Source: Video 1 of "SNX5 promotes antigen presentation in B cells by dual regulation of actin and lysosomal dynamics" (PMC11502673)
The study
The authors ask what SNX5, a protein that binds endocytic membranes, does in B cells at rest and when they meet antigen. They use the mouse IgG+ B-lymphoma line IIA1.6, with live imaging, immunostaining and siRNA silencing.

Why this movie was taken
It is part of the first description of the surface of living B cells. The cell expresses SNX5-GFP from a transfected plasmid; a companion movie shows GFP alone as the control. Imaging is single-plane epifluorescence, one frame per minute, with a printed clock from 0 to 19 min. The cell is unstimulated for about the first 10 min; soluble antigen (an immune complex of anti-mouse IgG F(ab')2 fragments that cross-links the B-cell receptor) is then added. There is one panel. The contrast appears inverted, so darker should mean more GFP; this is judged from the frames, not stated. The methods mention denoising for epifluorescence. Scale bar 10 µm.

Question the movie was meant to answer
Where is SNX5-GFP in a living B cell, does the cell form membrane ruffles, and does either differ before and after soluble antigen is added?

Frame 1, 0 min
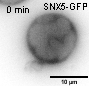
This IIA1.6 B cell carries IgG B-cell receptors over an actin-supported membrane. Cross-linking these receptors normally triggers signalling, actin remodelling and antigen uptake into endosomes. SNX5 combines a PX domain with a BAR domain that binds curved membrane. Its PX domain was reported to bind PtdIns(3)P and PtdIns(3,4)P2 [PMC2576169], but its structure lacks the usual lipid-binding pocket, so direct lipid binding is disputed [PMC5348129]. In other cells SNX5 helps form endosomal recycling tubules, and in HEK cells growth factor recruits it to ruffles [PMC2576169], the actin-driven sheets that can fold back and trap fluid in macropinocytosis. The movie tests whether SNX5 and ruffling at the surface need antigen or are already present at rest.

No antigen has been added yet, and the cell is round, about 13 µm across, but its surface is already uneven. SNX5-GFP fills the cell diffusely, as expected for a largely cytosolic overexpressed protein, and is concentrated in several patches along the cortex. The longest patch lies at the base of a faint, thin veil that reaches a few micrometres beyond the cell body, probably a membrane ruffle. A bent, dense structure near the cell centre could be an endosomal cluster, or a fold on the upper or lower surface, since epifluorescence collects light from outside the focal plane. The densest cortex carries about 1.3 times the typical signal of the cell body, against about 1.1 in the companion cell expressing GFP alone. That favours SNX5 recruitment, but the companion cell has no comparable folds, so thicker folded membrane remains possible.

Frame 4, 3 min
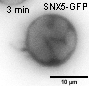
The resting B cell keeps remodelling its surface without antigen: it has lost the veil at its lower edge and now extends a different protrusion from its flank. The veil narrowed to a looped fold within a minute, a thin projection stood nearby at 2 min, and both are gone. The new protrusion has a dense base about 1 µm long and a faint extension reaching roughly 4–5 µm from the cell. This turnover supports the ruffle reading and probably reflects brief local actin assembly and collapse, though a sheet seen edge-on can resemble a spike. No trapped fluid compartment is resolved, so uptake is not shown.

SNX5-GFP also remains concentrated in the lower cortical patch after the veil has gone, while the flank patch has faded. The central structure had lengthened toward the lower patch by 1 min and then largely persisted. Besides endosomes or surface folds, it could be cytoplasm between lobes of a GFP-poor nucleus.

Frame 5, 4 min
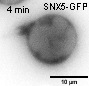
The resting B cell has pushed out a much larger ruffle within a minute, still without antigen, so strong membrane remodelling does not need acute receptor cross-linking. The dense part of the protrusion rises about 3 µm from a 4–5 µm stretch of cortex, roughly 4 µm from the flank spike, which has gone; a very faint strand continues to nearly 6 µm from the body. Its broad, angular shape and ragged margin fit an actin-driven folded sheet better than a smooth, pressure-driven bleb, although actin is not labelled.

SNX5-GFP is nearly as dense in this ruffle as in the lower cortical patch, and about 1.2 times as dense as over the much thicker cell body. No part of the ruffle outside the body is overlain by it, so overlap with the body cannot explain this. In the companion GFP-only cell, the few small protrusions reach only about half the body signal. This hints at enrichment on curved or phosphoinositide-rich membrane. However, that cell made no large ruffle, and folds stacked in the viewing direction above a GFP-poor nucleus in the body could give the same contrast.

The lower patch persists but has become uneven. The central structure has lost most of its arm toward that patch, so at least that part is changeable; endosome movement, surface folding or a focus shift could explain it.

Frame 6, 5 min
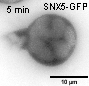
The resting B cell appears to be unfolding its ruffle into a wider sheet, still without antigen. The compact protrusion has become two SNX5-GFP-dense prongs, about 4 and 1–1.5 µm long, joined by a dense base, with a faint veil between and beyond them reaching about 6–7 µm from the body. Its attachment has also shifted along the cortex, probably because actin assembles at one side of the ruffle while the other collapses. The thin veil with thicker edges strengthens the folded-sheet reading over a bleb. A cup could look similar, but no closure or trapped fluid is visible.

SNX5-GFP is faint in the veil and dense in the prongs and base. Greater thickness there could explain this without recruitment, so the earlier hint of enrichment remains unproven.

The central structure has regained its arm toward the persistent lower patch and now branches between paler sectors. This fits cytoplasm between nuclear lobes or surface folds at least as well as an endosomal cluster; a focus shift could contribute.

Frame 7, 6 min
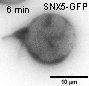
The resting B cell has gathered its open ruffle into a compact wedge, still without antigen. The two prongs and the veil between them are replaced by one SNX5-GFP-dense triangle about 4 µm long, with a thin strand beyond it and only a small ragged remnant where the shorter prong stood. The whole protrusion still reaches about 6 µm, so the sheet has narrowed sideways rather than withdrawn. Probably its actin support was lost unevenly and the membrane folded together; rotation to an edge-on view could look similar. The strand may be the folded veil, a filopodium or a retraction fibre. The wedge shows no pale fluid-filled space, so uptake remains unproven.

SNX5-GFP is denser in the wedge than it was in the open ruffle. Stacking of membrane and cytoplasm explains this readily, though recruitment could add to it.

The lower patch is now a smoother crescent along the cortex, and the central structure has faded and lost its clear link to it, through real rearrangement or a focus shift.

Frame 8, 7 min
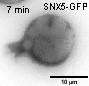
The resting B cell reopens its compact ruffle into a broad, ragged sheet, still without antigen. The wedge and its distal strand are replaced by a protrusion reaching about 4–5 µm, attached some 3–4 µm farther along the cortex toward the lower crescent. Probably actin assembles on that side while support is lost on the other, though swinging of the same fold would look similar. The upper cortical patch has stayed in place, so the whole cell has not simply turned in the plane of view.

A rounded, paler area about 2 µm wide now lies at the root of the ruffle, just inside the cell's round outline, partly bordered by denser SNX5-GFP. It is the first candidate for a cup or trapped fluid compartment. However, it is as grey as the rest of the cell body and only its rim is denser, so ordinary cytoplasm framed by folds remains at least as likely; closure is not shown.

SNX5-GFP is dense at the ruffle base and fainter toward its margin, again compatible with folding alone. The lower crescent persists and appears continuous with a faint internal arc where the branched central structure was, suggesting a surface fold or nuclear boundary rather than a stable endosomal cluster.

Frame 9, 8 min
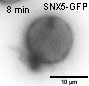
The resting B cell has collapsed its broad ruffle into a compact lobe, still without antigen. The lobe projects about 2 µm from the body and sits some 4–5 µm farther toward the lower crescent, continuing the earlier drift. Only a faint veil remains along the flank, with a thin strand reaching about 4–5 µm. Probably the sheet lost actin support there and folded back against the body. The upper cortical patch has kept its place while the protrusion travelled, so turning of the whole cell in the plane of view does not explain the drift; tilting about another axis still could. The lobe's blunt outline would also fit a bleb, but the adjoining veil favours a folded ruffle.

The pale candidate compartment has gone and no matching vesicle appears inside, so a transient gap or patch of cytoplasm between folds is now likelier than trapped fluid, although a vesicle could lie out of focus.

SNX5-GFP is densest where the lobe overlaps the body, as stacking alone would predict. The lower crescent has shrunk to a short remnant beside it, perhaps drawn into the same fold. The internal arc has faded while the upper cortical patch persists, broader and softer, so a focus shift may contribute.

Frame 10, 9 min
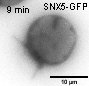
The resting B cell has drawn its compact lobe down into a flat cortical band, still without antigen, so the baseline includes repeated withdrawal as well as extension. A dense strip about 6 µm long now lines the flank, leaving only a stub of about 1 µm. Thin strands extend about 3–4 µm from near its two ends. Probably the ruffle lost actin support and settled against the body, leaving veil edges or retraction fibres; turning of the fold toward the viewer could look similar. A bleb can also retract within a minute, but the angular corners and strands fit a sheet better.

SNX5-GFP stays densest in this band although little now projects, resembling the patch that outlasted the first veil. That could reflect retention on folded membrane, or simply the collapsed sheet overlying the cell. No clear vesicle appears beneath it, so uptake remains unshown. The upper patch persists as a narrower streak reaching inward, more like a surface fold or cytoplasm beside the nucleus than a purely cortical patch.

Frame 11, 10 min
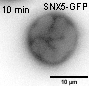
The B cell now shows no side protrusion at about the time antigen is due, but this cannot yet be read as a receptor response. The stub and thin strands at the flank have gone, and the 6 µm SNX5-GFP band has thinned into a cortical crescent with a separate patch at its upper end. Withdrawal was already under way at 9 min, so the ruffle probably finished collapsing. However, the cell edge is blurrier and the neighbouring cell has shifted, so adding antigen may have disturbed focus or rolled the cell, hiding thin veils.

SNX5-GFP also marks a branched network: the upper streak now runs about 6 µm toward the centre, where arms about 2–5 µm long spread between paler sectors, one reaching the flank patch. Its resemblance to the 5 min pattern favours folds on the upper or lower surface, or cytoplasm in nuclear grooves, moving in and out of focus. Newly gathered endosomes remain possible, but no distinct vesicles are resolved.

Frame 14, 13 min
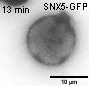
The B cell is ruffling again, now in the period after antigen was due. For two minutes it stayed nearly round while the SNX5-GFP streak at the upper cortical patch widened into a dense wedge. By 13 min a blunt, ragged protrusion about 3–4 µm wide and 2 µm high stands there, away from the collapsed flank ruffle, with a faint strand reaching a few micrometres beyond. Probably local actin assembly raised a fold where membrane was already gathered, or a fold on the upper or lower surface rolled to the edge. The ruffle is no larger than those at rest, so one event cannot be credited to receptor cross-linking.

SNX5-GFP is densest at the ruffle base, again explicable by overlap. The flank patch has faded, and a short cortical patch has appeared on the lower side opposite the older crescent. The central network blurred as the cell edge sharpened, suggesting the two lie in different planes. This favours surface folds over endosomes, though real dispersal is possible; no antigen-filled vesicle is resolved.

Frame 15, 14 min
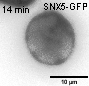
The B cell has lost its compact ruffle within a minute and regained a smooth outline, so the period after antigen was due shows the same extension and withdrawal as at rest. The cell is now slightly elongated, about 14 by 13 µm, because the cortex beside the former ruffle has moved out by roughly 1 µm. Probably the fold lost its actin support and settled against the body, while cytoplasm filled that shoulder. Rolling that carried the ruffle onto the upper or lower surface could look similar, and the neighbouring cell has also shifted.

SNX5-GFP spreads from the dense ruffle base into a broad, softer zone beneath the flank, as a flattened or out-of-focus fold overlying the cell would predict. The lower flanks have meanwhile paled to about three quarters of the typical body signal, so the SNX5-rich side is now opposite the lower cortex that was densest early in the rest period. This exchange began before antigen, as signal left the lower crescent from 8 min, so antigen need not have caused it. No vesicle is resolved, so this is not evidence of uptake. The lower crescent persists weakly, the patch opposite it remains and looks rounder, and the central network is more diffuse, still without distinct endosomes.

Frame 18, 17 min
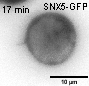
The B cell stays only weakly protrusive some 7 min after antigen was due, making two small, brief extensions rather than a burst of ruffling. A corner under 1 µm high with faint wisps rose beside the former ruffle at 15 min and was gone by 16 min. By 17 min a new bump with a faint strand of about 2 µm stands on the opposite flank, while the body has rounded to nearly 14 µm. The strand could be a filopodium or a small ruffle seen edge-on. Receptor signalling may have altered actin turnover, but ruffling also paused at rest, and one cell cannot separate the two.

SNX5-GFP builds over these minutes into a cortical crescent about 7 µm long that ends near the new bump, so local gathering there is possible. The dense zone beneath the other flank sharpens into a band with an arm toward the centre, while one lower patch fades and the other flattens. Rolling or refocusing of surface folds could explain these shifts together. Gathered endosomes remain possible, but no distinct antigen-filled compartment is resolved.

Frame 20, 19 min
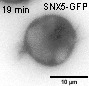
The B cell resumes ruffling about 9 min after antigen was due, so the weak protrusion seen up to 17 min was a pause, not lasting suppression. The earlier bump and strand withdrew by 18 min, while a tiny point appeared on the opposite flank. By 19 min a triangular, thin-edged protrusion stands about 2 µm high, with a faint fringe to about 3.5 µm, centred only 1–2 µm along the cortex from the old bump, so the same region protrudes again. Faint wisps lie across the cell. It covers about 11–13 µm², well below the 24–40 µm² of the resting ruffles at 4–8 min, so this cell shows no antigen-driven increase in ruffling.

SNX5-GFP lined this lower flank as a smooth crescent at 18 min, before the ruffle rose from it. Local gathering may precede protrusion, but a flattened fold lifting or rolling into profile would look the same. The dense inner zone now lies nearer the cell centre, at about 1.3 times the typical body signal, no denser than the central network was at rest (5 min). The pale oval beside it, about 3 µm wide, lies where the lower side has been pale since about 13–14 min, so it is not clearly a new compartment. Endosome clustering and a fluid-filled compartment are possible, but so are an overlying fold and a nuclear lobe, and no antigen is labelled. The companion GFP-only cell shows no inner zone this dense, so GFP alone is an unlikely cause, but it also lacks comparable folds.

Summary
The IIA1.6 B cell repeatedly raises and withdraws thin, folded protrusions, probably ruffles built by local actin assembly, while its body stays nearly round. At rest, a veil present at 0 min was lost by 3 min. A larger ruffle rose at 4 min, opened into two prongs joined by a veil at 5 min, folded into a wedge at 6 min and reopened at 7 min. It collapsed into a lobe at 8 min and flattened against the cortex by 9–10 min. After antigen was due, the cell was quiet, ruffled at 13 min, withdrew by 14 min, made only small extensions at 15–18 min, and ruffled again at 19 min.

SNX5-GFP was diffuse throughout, with denser patches at the cortex, in ruffles and in a changeable central network. Its densest cortex and large resting ruffles carried about 1.1–1.3 times the body signal. In the companion GFP-only cell the cortex reached about 1.0–1.1 and the few small protrusions about half. Recruitment is therefore favoured, but that cell made no large ruffle, so stacked membrane and cytoplasm are not excluded. No fluid- or antigen-filled vesicle was resolved.

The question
The movie answers this partly. It clearly shows large, short-lived protrusions on an unstimulated B cell (0 and 3–9 min); their veils and ragged margins support ruffling (0, 5, 7 min). SNX5-GFP lies in the cytoplasm, at the cortex and in these ruffles before antigen (0, 5, 8 min) and afterwards (13, 19 min). Ruffling continues after antigen was due but is smaller: about 8 µm² at 13 min and 11–13 µm² at 19 min, against 24–40 µm² at 4–8 min. The SNX5-rich side moved from the lower cortex (0–7 min) through the flank to the upper side (11–19 min). This began before antigen, so it cannot be credited to antigen; rolling or refocusing may contribute. The denser inner zone at 19 min could be clustered endosomes or an overlying fold, and is no denser than the central network at rest. One cell per construct, a single plane and no antigen label leave specific enrichment and subtle antigen effects unresolved.

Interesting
First, SNX5-GFP-dense cortex sometimes preceded a ruffle (upper patch before 13 min, lower crescent at 18 min before 19 min) and sometimes outlasted one (0–3 and 9–10 min). SNX5 could mark sites primed for ruffling, or folds could simply lie flat there. Confidence is low. Fast 3D imaging with membrane and actin markers, GFP alone and PX- or BAR-domain mutants would separate these.

Second, the resting ruffle travelled about 9 µm along the cortex while folding and reopening (4–8 min). The upper cortical patch kept its place, so in-plane turning of the cell is not the cause, though tilting remains possible. In the companion transmitted-light movie, the control cell's ruffle site also shifted about 4 µm in 5 min while an internal landmark stayed still. Actin assembly may travel sideways as a wave (moderate confidence for the migration, low for the cause). Actin imaging with Arp2/3 inhibition would test this.

Third, a branched central SNX5-GFP pattern was present at 1–3 and 5 min, was lost at 8–9 min, and returned in much the same place and shape at 10–12 min. A structure leaving and re-entering focus, such as cytoplasm in nuclear grooves or a surface fold, fits this (moderate confidence); endosomes are less likely. The GFP-only cell lacks this pattern, but free GFP usually enters the nucleus, so its absence does not decide. Nuclear, membrane and endosome markers in confocal stacks would distinguish them.

